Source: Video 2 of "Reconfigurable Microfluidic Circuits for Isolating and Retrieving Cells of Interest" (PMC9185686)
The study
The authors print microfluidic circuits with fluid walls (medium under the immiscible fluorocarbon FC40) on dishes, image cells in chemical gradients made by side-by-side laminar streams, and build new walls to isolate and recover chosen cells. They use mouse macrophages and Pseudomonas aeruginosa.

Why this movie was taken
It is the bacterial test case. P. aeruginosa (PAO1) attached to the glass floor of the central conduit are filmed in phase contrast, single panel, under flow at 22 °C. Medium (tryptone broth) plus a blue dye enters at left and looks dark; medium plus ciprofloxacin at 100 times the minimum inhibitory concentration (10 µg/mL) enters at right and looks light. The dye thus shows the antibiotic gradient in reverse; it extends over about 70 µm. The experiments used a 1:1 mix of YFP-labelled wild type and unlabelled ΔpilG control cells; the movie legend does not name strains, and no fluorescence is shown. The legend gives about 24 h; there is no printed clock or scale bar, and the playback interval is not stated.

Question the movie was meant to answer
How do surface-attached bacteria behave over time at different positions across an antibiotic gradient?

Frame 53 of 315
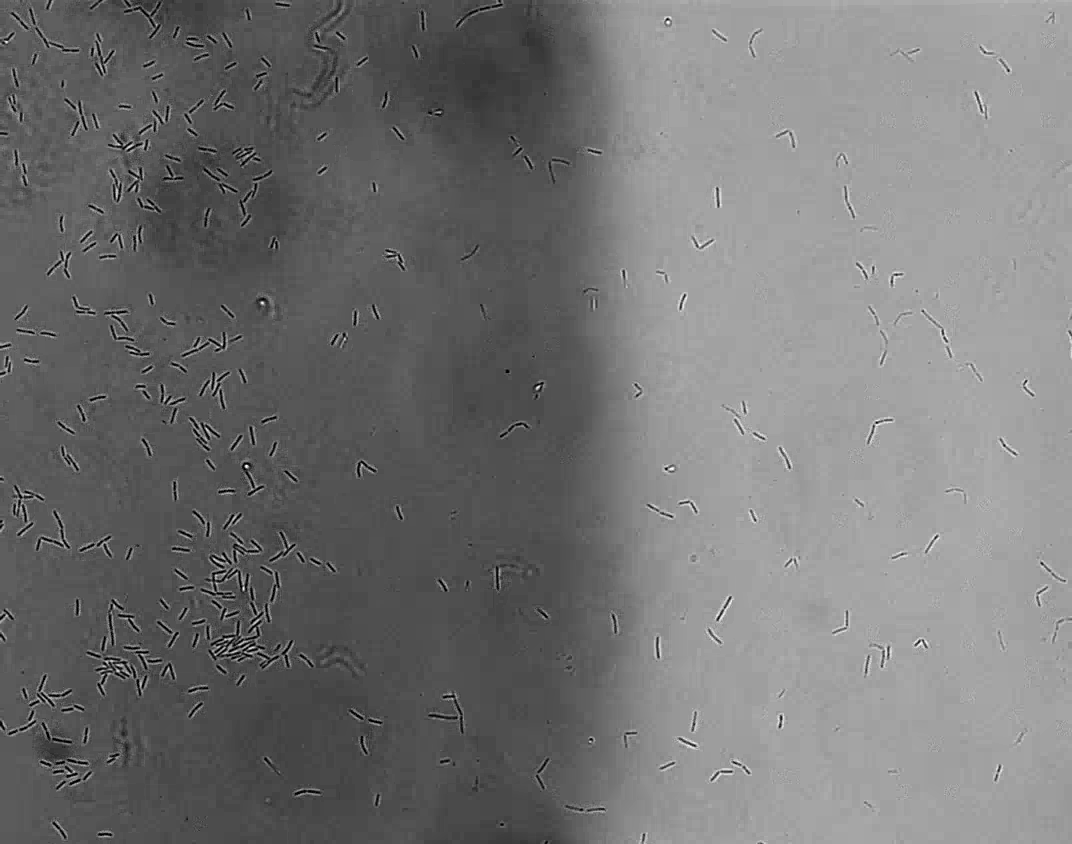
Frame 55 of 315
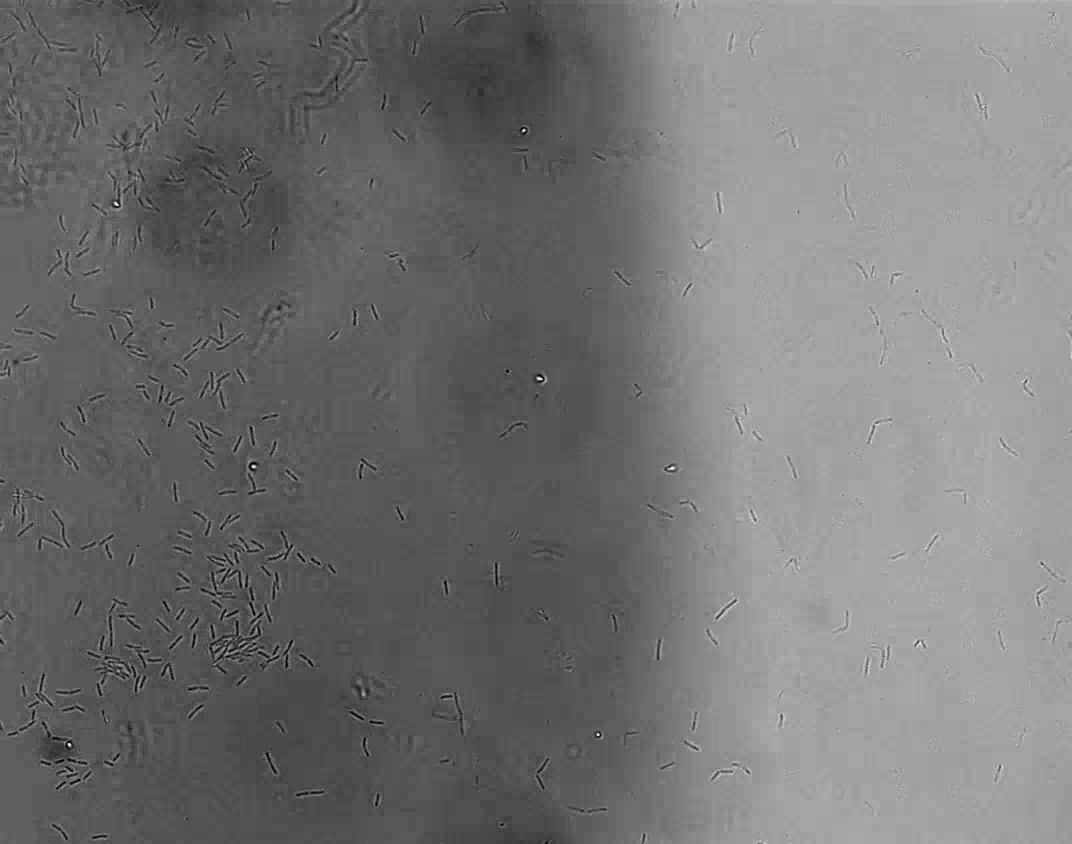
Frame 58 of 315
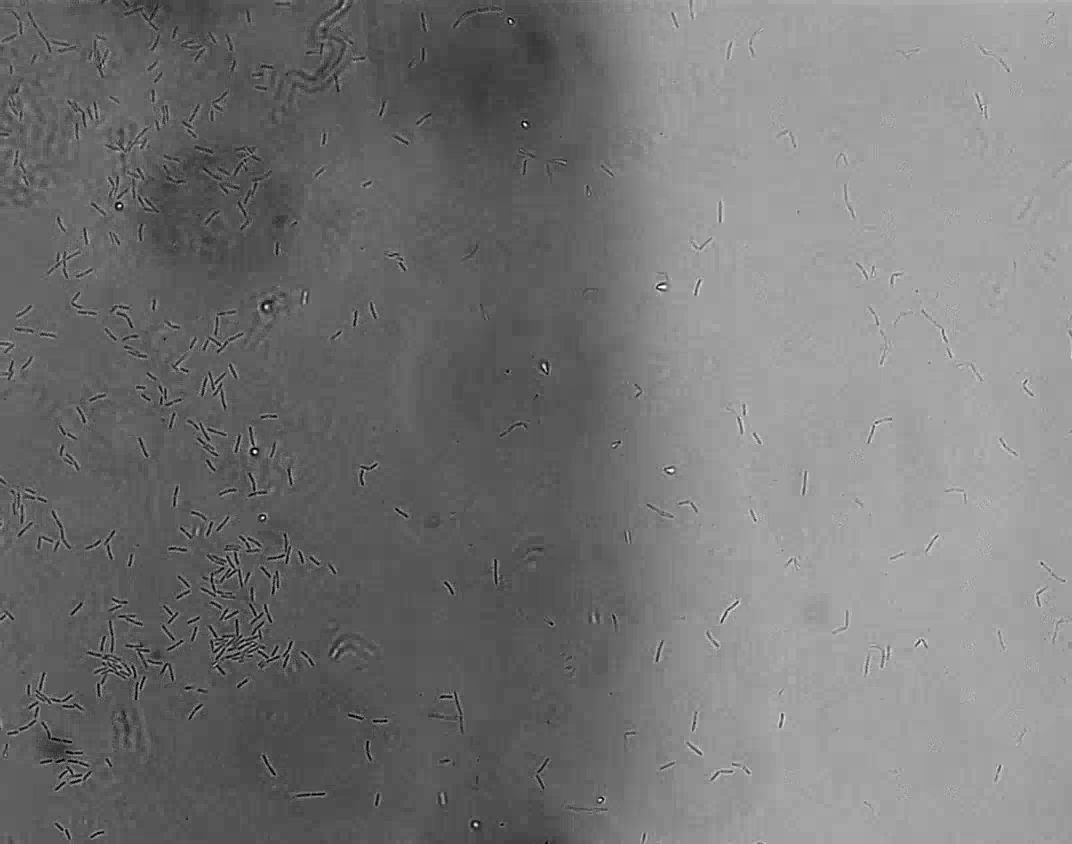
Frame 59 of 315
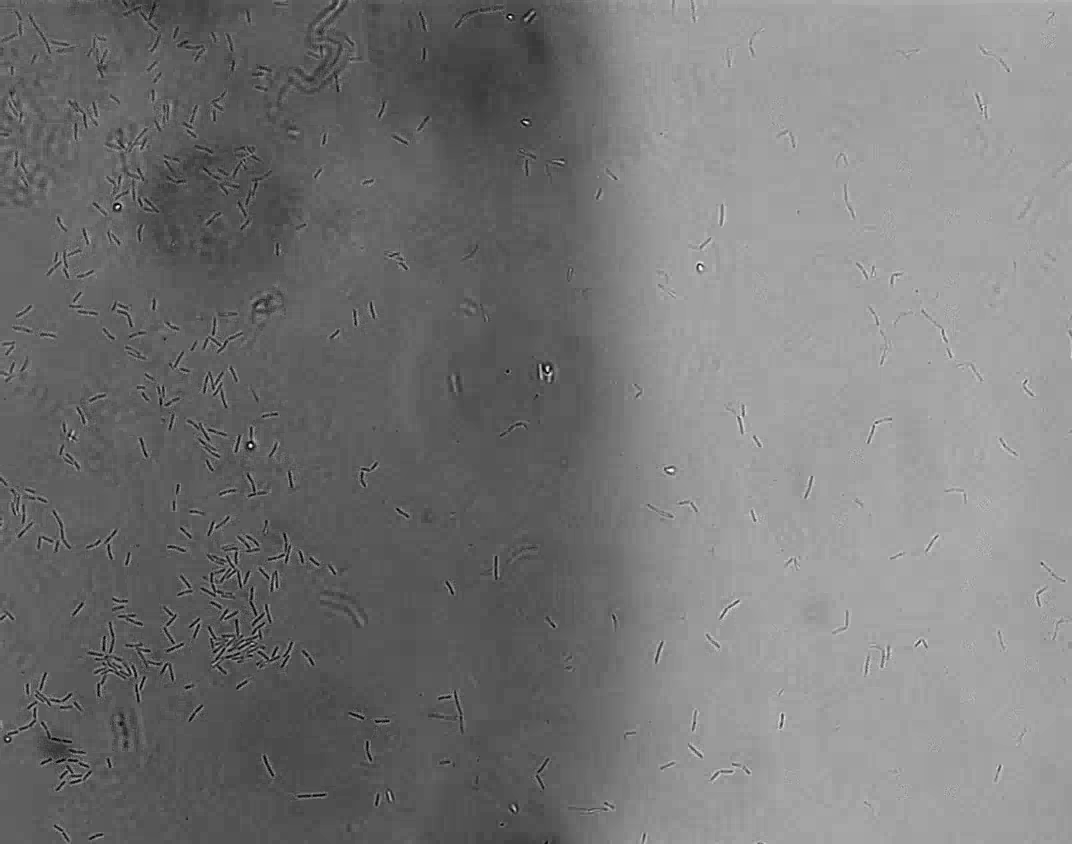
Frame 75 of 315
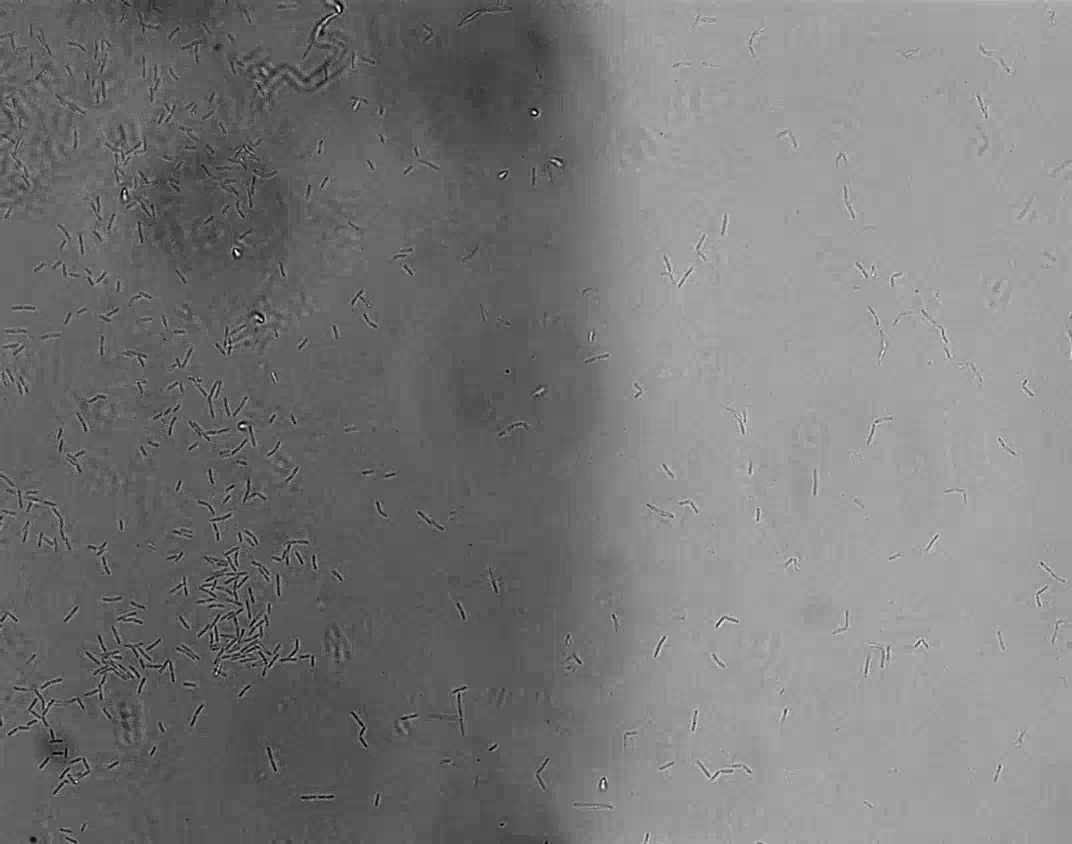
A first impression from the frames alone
A migrant stays mobile in drug for most of the movie, arrests, and only later turns pale without filamenting or detaching. Seen: in the close-ups one long rod/doublet can be linked from about frames 53-58. It swings, creeps and rests at several places in the drug. It leaves an L-shaped resident pair between frames 233 and 234, then stops beside the parallel residents. It is dark and fixed in frames 234-263, looks clearly paler from about frame 270, and stays in place to frame 315 while neighbours remain dark. With even spacing over 24 h, that is roughly 13-14 h of movement, then about 2-3 h dark and still, then a pale body. Inference: this looks like a newcomer becoming a resident, in the order loss of movement first and loss of optical density second. The notes contrast mobile newcomers with inert residents but do not show one becoming the other. Loss of cytoplasm would lower phase contrast, but this movie has no viability marker, and links across gaps of up to nine frames are not certain.

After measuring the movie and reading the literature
Moving bacterium lengthens in drug, then abruptly empties
One Pseudomonas rod already in the antibiotic stream when filming starts keeps moving and lengthens by about 65%, comes to rest, and then loses about half of its optical density between one frame and the next, which looks like sudden lysis rather than slow fading.

What cannot be tested comes first: there is no membrane, pyocin or strain marker, no second bacterial movie, and moving rods that did not lyse were not counted.

The first reader saw a real cell with a real change of state, but described important parts wrongly. Followed frame by frame, the rod is already in clear drug medium in frame 1, about 120 px beyond the dye half-maximum, so the movie cannot show that it crossed from the drug-free side. It travels about 340 px along the conduit and 93 px deeper into the drug. Most of this is in the inferred flow direction, but around frames 60-68 both poles move upstream. It rests by an L-shaped resident pair for about 33 frames, leaves between 233 and 234, and settles near the parallel residents.

It also grows. Median length rises from 25 to 41.5 px (x1.65), and the trend holds in sharp frames alone. Among 28 near-static residents the median length ratio over frames 165-315 is 0.99; 2 of 28 exceed 1.1. 'Without filamenting' is wrong, though a constriction makes this a modest elongating doublet.

The paling is a one-frame event. Between 264 and 265 darkness falls from 81 to 47 and integrated density halves, while three neighbouring references do not change. The body thins and a knob forms at one end. This looks like a lysed ghost. A second moving rod lengthens x1.23, rests, shows a dark sphere in frame 172 and a pale remnant in 173. So 2 of 2 one-step events clearly found were in moving, lengthening rods; both were chosen because they lysed.

Against a clean split, 1 of 28 residents does pale, gradually over about 100 frames, with no one-frame drop above 8, and 7 of 28 were pale from the start. Stillness precedes lysis in both rods, but the main one had rested before and moved on, so an ordered death programme is not shown.

My reading is continued growth and movement with halted separation, ending in sudden lysis; pyocin endolysin is a likely cause, but inferred. The nearest paper opened, PMC9734745, already reports motile PAO1 cells in ciprofloxacin gradients turning on pyocins and lysing; explosive lysis of long, ciprofloxacin-stressed rods is established. What is left is a measured history in two cells. A proper test would score length, movement and lysis time of every drug-side cell with a pyocin reporter and propidium iodide, against a lys mutant.

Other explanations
1. Focus or compression change: rejected for the 264-265 step, as neighbours do not change. Focus flickers before frame 163, so early density is unusable.
2. Pale body is another cell: about 3%. Same site and lower end, consecutive frames 256-279.
3. One half of a doublet detached, leaving a paler mate: about 7%. Length falls only to 37.8 px at once and the whole remaining body is paler.
4. Slow depolarisation then permeabilisation (first reader): about 5% for this rod, as density is flat and then drops in one frame. Slow paling does occur in 1 of 28 residents, so it is a real alternative fate in this movie.
5. Lysis by another route (membrane rupture, phage, neighbours' pyocins): about 30%; not separable here.
6. Path is passive dragging by flow: about 20% for most of the path; upstream displacement of both poles argues against it for frames 60-68.
7. Elongation is a segmentation artefact: about 5%; sharp frames keep the trend and residents are flat.

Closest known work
NEAREST: PMC9734745 'Suicidal chemotaxis in bacteria' (opened, passages), the companion paper with the same wild-type PAO1, drug and medium. Same: cells remain motile at up to 1000x MIC for the rest of the experiment (about 5 h), are terminal, express pyocins and often lyse; Fig. 4B/Movie 5 follow one moving cell to lysis with a propidium burst. It also says the SOS response stalls division. Differs: no length course or rest before lysis, and no phase ghost, in the passages read; the pyocin pattern shown is at 10x MIC. Its movies were not viewed.
PMC4834629 explosive cell lysis (opened, passages): rod to round to explosion, often in long or dividing rods, induced by ciprofloxacin, needs Lys. Differs: annihilation, not a lasting ghost.
PMC10896071 levofloxacin (opened, passages): filamentation, spheroplasts and explosive lysis over 24 h at about 15x MIC. Differs: agarose pads, no gradient or motility.
PMC8131026 and PMC8609362: abstracts only.
LEFT AS NEW: a measured history of movement, lengthening, rest and one-step paling in 2 rods in flow.

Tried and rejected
Unanchored tracker lost the rod at frame 5 and followed residents; discarded. Paling census on frames 161-315 gave 61 hits; by eye (43 viewed) it recovers the target and the 171-173 rod (two hits), almost all others swing out of the mask, and one (290; 687,263) is ambiguous. It yields no lysis rate. The earlier claim that residents do not pale was too broad: 1 of 28 does, gradually, and 7 of 28 were already pale. Early density not interpreted because of focus flicker. Linear against exponential growth undecided. No pixel-to-micrometre conversion. Not runnable: lys, pilus or reporter tests; a repeat movie.

